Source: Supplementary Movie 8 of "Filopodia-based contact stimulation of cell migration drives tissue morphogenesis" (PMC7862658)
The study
The authors culture developing testes from Drosophila pupae outside the body and film the nascent muscle cells (myotubes) that migrate as a sheet over the testis surface. They use genetic, drug and laser perturbations to ask how these cells move together.

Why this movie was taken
It is a close-up of myotubes at the front edge of the migrating sheet, without any stated perturbation. Testes are taken about 33 h after puparium formation. FAT-EGFP (green) is a focal adhesion targeting reporter that labels cell–matrix adhesions; Myr-RFP (magenta) labels cell membranes. The driver is not stated for this movie, probably the muscle driver mef2-Gal4. Single panel, spinning disc microscopy; close-ups were taken as z-stacks every 2 min, and the printed clock runs from 0 to 44 min over 23 frames. A scale bar is drawn but its length is not printed (10 µm in the matching figure panels).

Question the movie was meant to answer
Where in migrating myotubes are cell–matrix adhesions found, and how do they behave over time?

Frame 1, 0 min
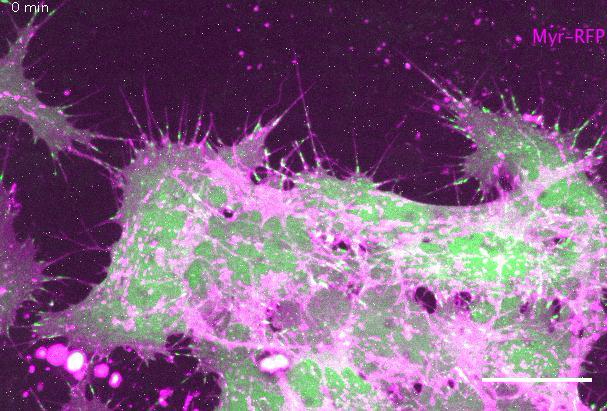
Nascent myotubes, the multinucleate precursors of the testis muscle coat, are spreading over the testis as a cohesive sheet, and here the cells at its front edge face open substrate. To move, such a cell must protrude, grip the matrix, pull and release, normally through integrin adhesions linked to actin. FAT-EGFP carries a focal adhesion targeting domain, known from focal adhesion kinase to dock at adhesions, so compact spots or streaks of it mark probable grip sites, while Myr-RFP outlines the membrane. The movie asks where these grips form and how long they last.

At time zero the front cells are already protrusive: long, thin filopodia, some branched, fan into free space, with no broad lamellipodium obvious. FAT-EGFP concentrates in short streaks along many filopodia, often toward their bases, suggesting that the filopodia themselves hold the matrix. The smooth, concave margin between two protruding regions bears few filopodia and is probably under tension. Filopodia also span the gaps between neighbours, and small holes interrupt the sheet. The diffuse, rounded FAT-EGFP areas in the cell bodies are probably unbound reporter, partly in nuclei, and the z-stack view could hide adhesions beneath them. One frame cannot separate growing filopodia from retraction fibres.

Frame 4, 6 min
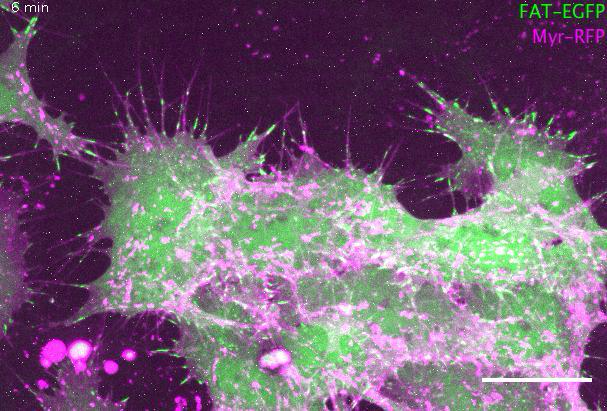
The front myotubes are regripping and retracting at different edges rather than advancing as one front. On the left lobe, FAT-EGFP streaks now lie farther out along the fan of filopodia, while the lobe's edge has barely moved, consistent with adhesions forming or maturing along existing protrusions. The branched protrusion beside it loses its long distal filopodium but keeps FAT-EGFP streaks near its shortened tip.

The margin facing the gap behind this lobe withdraws quickly, and by 4 min thin membrane strands trail from it, probably retraction fibres. The left flank becomes scalloped between anchored points, and the concave front margin becomes deeper and narrower, as expected if contraction pulls in edge between grips. Inside the sheet, most small holes close, so neighbours are sealing their gaps. The diffuse FAT-EGFP patches change outline within minutes, so many are probably cytoplasm framed by overlapping membranes rather than nuclei, as suggested earlier.

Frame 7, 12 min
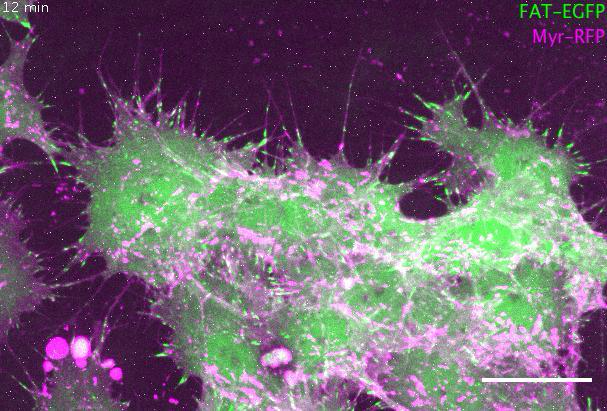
The front myotubes are remodelling their edges in opposite directions at once, and their grips seem to guide where the membrane goes. The left lobe spreads between its front filopodia, so several FAT-EGFP streaks now sit at or near its edge, and its upper flank bulges toward the neighbouring cell. Its lower corner lets go early, by 8 min, and rounds up quickly; the strands left behind are probably retraction fibres. Release of weakly held grips under contraction would explain this. In the space it vacates, the cell below starts to spread upward.

The bay is closing from its mouth and from the right lobe's side. A thin, FAT-EGFP-poor fan from the right lobe reaches toward the central margin with streak-bearing filopodia at its edge, and strands spanning between the two enclose a rounded gap by about 8 min. The open bay loses roughly a third of its area while its smooth inner margin barely moves. This suggests bridging by protrusions more than purse-string contraction.

Filopodia on the central margin and right lobe lengthen into empty space, so these at least are growing. Inside the sheet, small gaps reappear around 8–10 min, so the earlier sealing was not permanent, and parallel FAT-EGFP streaks there probably mark grips beneath or between overlapping cells.

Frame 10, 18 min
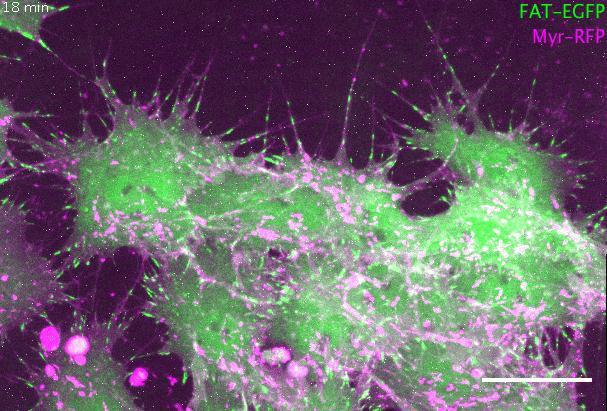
The front myotubes are now closing gaps by spreading cell bodies as well as by bridging them with filopodia, while other edges still pull apart. Below and beside the left lobe, about a quarter of the open space disappears within 6 min. The cell below does much of this: it spreads upward behind a fringe of streak-bearing filopodia. The sheet's flank grows a dense brush of FAT-EGFP-bearing filopodia that meets this cell's by 18 min, dividing the open space. Streaks also line several longer strands there, so the earlier reading of passive retraction fibres is too simple: some are probably gripping filopodia, although retraction fibres can retain adhesions.

In the bay, bridging membrane thins by 16 min to a strand joining the two sides, yet the smooth-edged hole beneath persists, so bridging comes well before sealing. The upper-left neighbour draws back from the left lobe, leaving streak-bearing filopodia across the widening gap.

Long filopodia on the central margin persist throughout and carry several streaks along their shafts, suggesting multiple grips per filopodium. Near the sheet's lower right edge, a strand-crossed gap opens, probably under tension.

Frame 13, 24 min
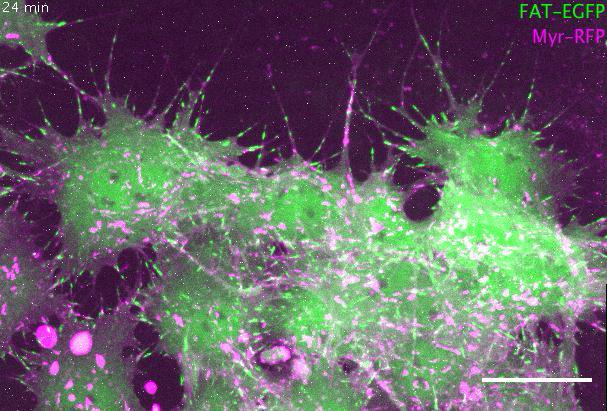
The front myotubes are now spreading into the gaps they had bridged. The left lobe widens toward its left neighbour, and the cell below keeps spreading up to meet it, so the open space on this side shrinks by over a third in 6 min, leaving small pockets. FAT-EGFP streaks crowd the facing edges, so the membrane is probably filling in between gripped filopodia. In the bay, the right lobe's wall moves inward, with streaks appearing on it by 22 min, while the opposite wall stays smooth. The hole becomes narrower and rounder, losing about a quarter of its area, which suggests one-sided, adhesion-supported spreading plus edge tension.

The upper-left neighbour advances again with a new streak-bearing filopodium, so its earlier withdrawal was temporary. The strand-crossed gap at the lower right partly fills. Streaks on the right lobe's outer flank stand out at 22 min but are sparse by 24. Diffuse FAT-EGFP dims there too, so a change in focus or membrane height is as likely as turnover.

One long central filopodium thickens and branches near its tip, and Myr-RFP gathers along its shaft in short bright segments, perhaps membrane carriers moving inside it. Rounded FAT-EGFP patches with a dark central spot, possibly a nucleolus, make some nuclei likely after all.

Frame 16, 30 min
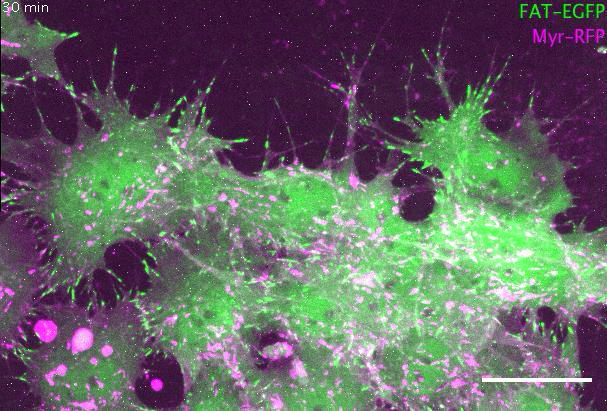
The front myotubes are advancing where grips cluster. On the right lobe, FAT-EGFP streaks gather by 28 min into a parallel tuft around the bases of the long filopodia, and by 30 min the cell front has filled forward among them. The left lobe's right shoulder similarly spreads between streak-bearing filopodia. This supports filopodial adhesions as footholds for the advancing membrane, with actin growth probably driving it.

The right lobe's outer flank regains a row of streaks at 26 min, then loses most by 28, yet its membrane keeps spreading outward. Such repeated flicker favours a change in focus or membrane height over fast turnover.

The left lobe and its left neighbour close about half of the gap still open between them. Below the lobe, closure is uneven: the lobe spreads toward its lower neighbour on one side, while strands between pockets disappear on the other, merging them into one larger rounded hole. The bay's smooth-edged hole barely shrinks. Along the central filopodium, the bright Myr-RFP segments leave most of the shaft by 30 min, though the shaft and its branches persist, so the membrane load changes faster than the filopodium itself.

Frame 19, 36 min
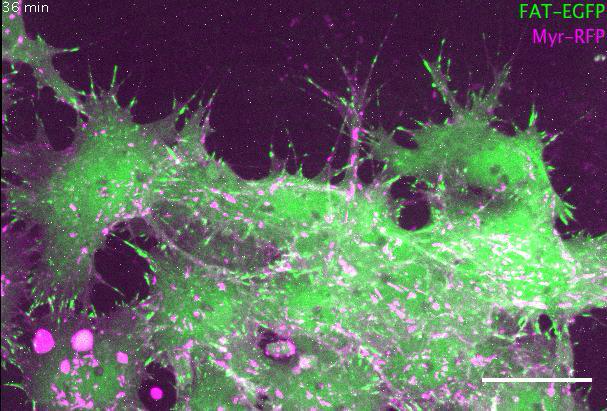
The front myotubes are moving their grips, and membrane retreats where streaks thin out. The right lobe's FAT-EGFP tuft thins stepwise, to well under half its streak area by 36 min, and its front stops advancing, leaving two branched, streak-bearing stalks with a concave edge between them. The outer flank draws inward to a smooth arc held by streaks at its shoulder and lower end, suggesting contraction between remaining grips. Meanwhile the lobe spreads along its bridging filopodia toward the central margin, trapping a small new hole, while the older bay hole shrinks by only about a fifth. Between this hole and the lobe's body, diffuse FAT-EGFP falls sharply from 32 min, leaving a thin, dark zone, so the cell is emptying there.

The left lobe's right shoulder also withdraws. The hole below this lobe grows by over a third and merges with a pocket, still crossed by streak-bearing strands, and one such strand sets off a small second opening. Lower down, the rounded hole between the lower neighbour and the sheet shrinks by some 40%, so neighbouring gaps have opposite fates. The left lobe's link to the upper-left neighbour thickens, so bridges can become broad contacts. Bright Myr-RFP segments refill the central filopodium's shaft, as if membrane moves along it.

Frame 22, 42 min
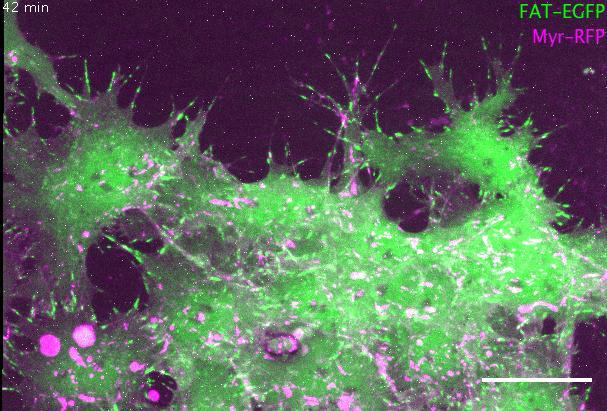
The right lobe is redistributing its cell body: cytoplasm keeps leaving the region beside the bay and gathers near the outer flank and front. The loss of diffuse FAT-EGFP, which began close to the bay, now spreads toward the lobe's front side, and the thin zone behind it becomes strand-crossed, while the right stalk thickens and fills with reporter. The simultaneous loss and gain favour contraction-driven flow or cell shifting over a focus change. The strand that divided the bay hole gives way by 38 min, and the hole then widens by about a third beside the thinning zone, so bridging and one-sided spreading did not commit it to closure. The small hole trapped at the front does disappear by 42 min.

The flank pulls farther inward but leaves short, streak-bearing filopodia, consistent with grips resisting retraction. The central filopodium carries more streaked branches, and the right lobe now reaches its shaft, where it could use these as footholds, although gaps remain at its base.

Below the left lobe, the second opening widens beside the enlarged hole, with the streaked strand between them holding, so tension is probably thinning the sheet here too. By contrast, the rounded hole beside the lower neighbour loses about two thirds of its area and strands now cross it.

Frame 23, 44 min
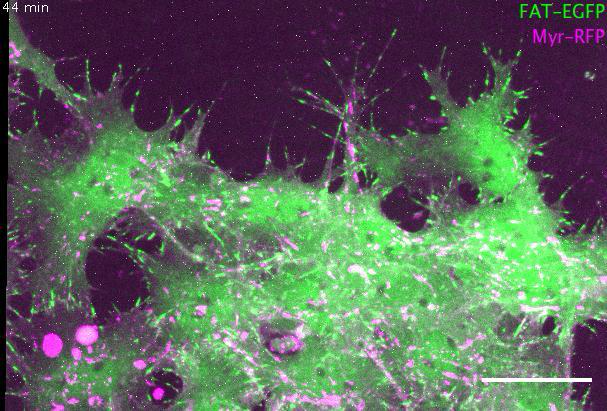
The right lobe's thinned zone beside the bay is being rearranged rather than clearly repaired. Diffuse FAT-EGFP recovers slightly between the streak-bearing strands and the bay hole shrinks a little, but Myr-RFP there does not rise, and a small rounded hole next to the lobe's body opens wider. Strands with streaks now separate the two holes. Protrusions may be filling in along surviving strands while the lobe pulls away on the other side; a cell at another height could also contribute.

The lobe's cell body stays gathered at the outer flank and front, with streaks lining the right stalk. Below the left lobe, the large opening and its streaked strands persist. Deeper in the sheet, longer FAT-EGFP streaks stand out, either newly elongated grips or ones brought into focus.

Over 44 min, probable matrix grips line filopodia, collect near advancing edges and occur within the sheet. Their repeated gain and loss accompany local advance and retreat, but this unperturbed movie cannot prove they drive it.

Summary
Nascent myotubes move over the testis as a connected sheet. Their front cells extend filopodia, form probable matrix grips along them, spread membrane between those grips and retract elsewhere. At 0 min, FAT-EGFP streaks already line filopodia facing open space. By 12 min, the left lobe has spread among its front filopodia, its lower corner has let go, and a fan from the right lobe, joined to the central margin by strands, has enclosed a bay. From 12 to 30 min, the left lobe and the cells beside and below it spread toward each other behind streak-bearing filopodia, removing about two thirds of the open space between them. Around 28–30 min, the right lobe's front fills forward through a streak-rich tuft. By 32–36 min the tuft thins, that front stalls between two stalks, its flank draws in, and its cytoplasm begins to leave the region beside the bay. Openings below the left lobe and beside the bay then widen, while a hole next to the lower neighbour nearly closes. The front thus remodels by local, reversible advance and retreat, probably through actin-driven protrusion, adhesion turnover and contraction; myosin II is known to be needed for these myotubes to migrate (PMC5769643).

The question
The movie answers partly. Location is fairly clear: FAT-EGFP streaks lie along filopodial shafts, at their bases and branches, at filopodia-rich edges facing free space or neighbours, and within or beneath the sheet (0, 12, 24, 36 and 44 min). Smooth concave edges carry few. Behaviour is less certain. Streak groups appear and disappear within minutes, gathering on the right lobe at 28–30 min and thinning over 32–36 min as its advance stops, while streak-bearing filopodia can outlast local retreat. Individual lifetimes cannot be read reliably at 2 min intervals, and focus changes mimic turnover, most obviously on the right lobe's flickering outer flank. The streaks are probable adhesions by reporter identity; function is untested here.

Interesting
First, single filopodia carry several streaks, so each may grip the matrix at many points rather than only at its tip. The pattern is clear, but the function is uncertain. Faster imaging with labelled integrin or talin, plus laser cutting between streaks, would test it.

Second, neighbouring gaps have opposite fates. The bay's rounded hole loses about half its area from 12 to 36 min but then loses its dividing strand and widens again, and the opening below the left lobe grows, while the hole beside the lower neighbour shrinks by about four fifths from 24 to 42 min. The bay's smooth edge, largely without streaks, may be under tension that balances spreading, or lack footholds for filling. Confidence is good for the size changes, low for cause. Myosin imaging, edge ablation and measuring recoil would distinguish these.

Third, Myr-RFP gathers in bright segments along the central filopodium's shaft, leaves and returns, while streaked branches multiply near its far end. It could be a stalk through which membrane is carried to prepare footholds, since the right lobe later reaches its shaft. Confidence is low; overlapping filopodia are possible. Single-cell labelling, actin and microtubule markers, and ablating the stalk would help.

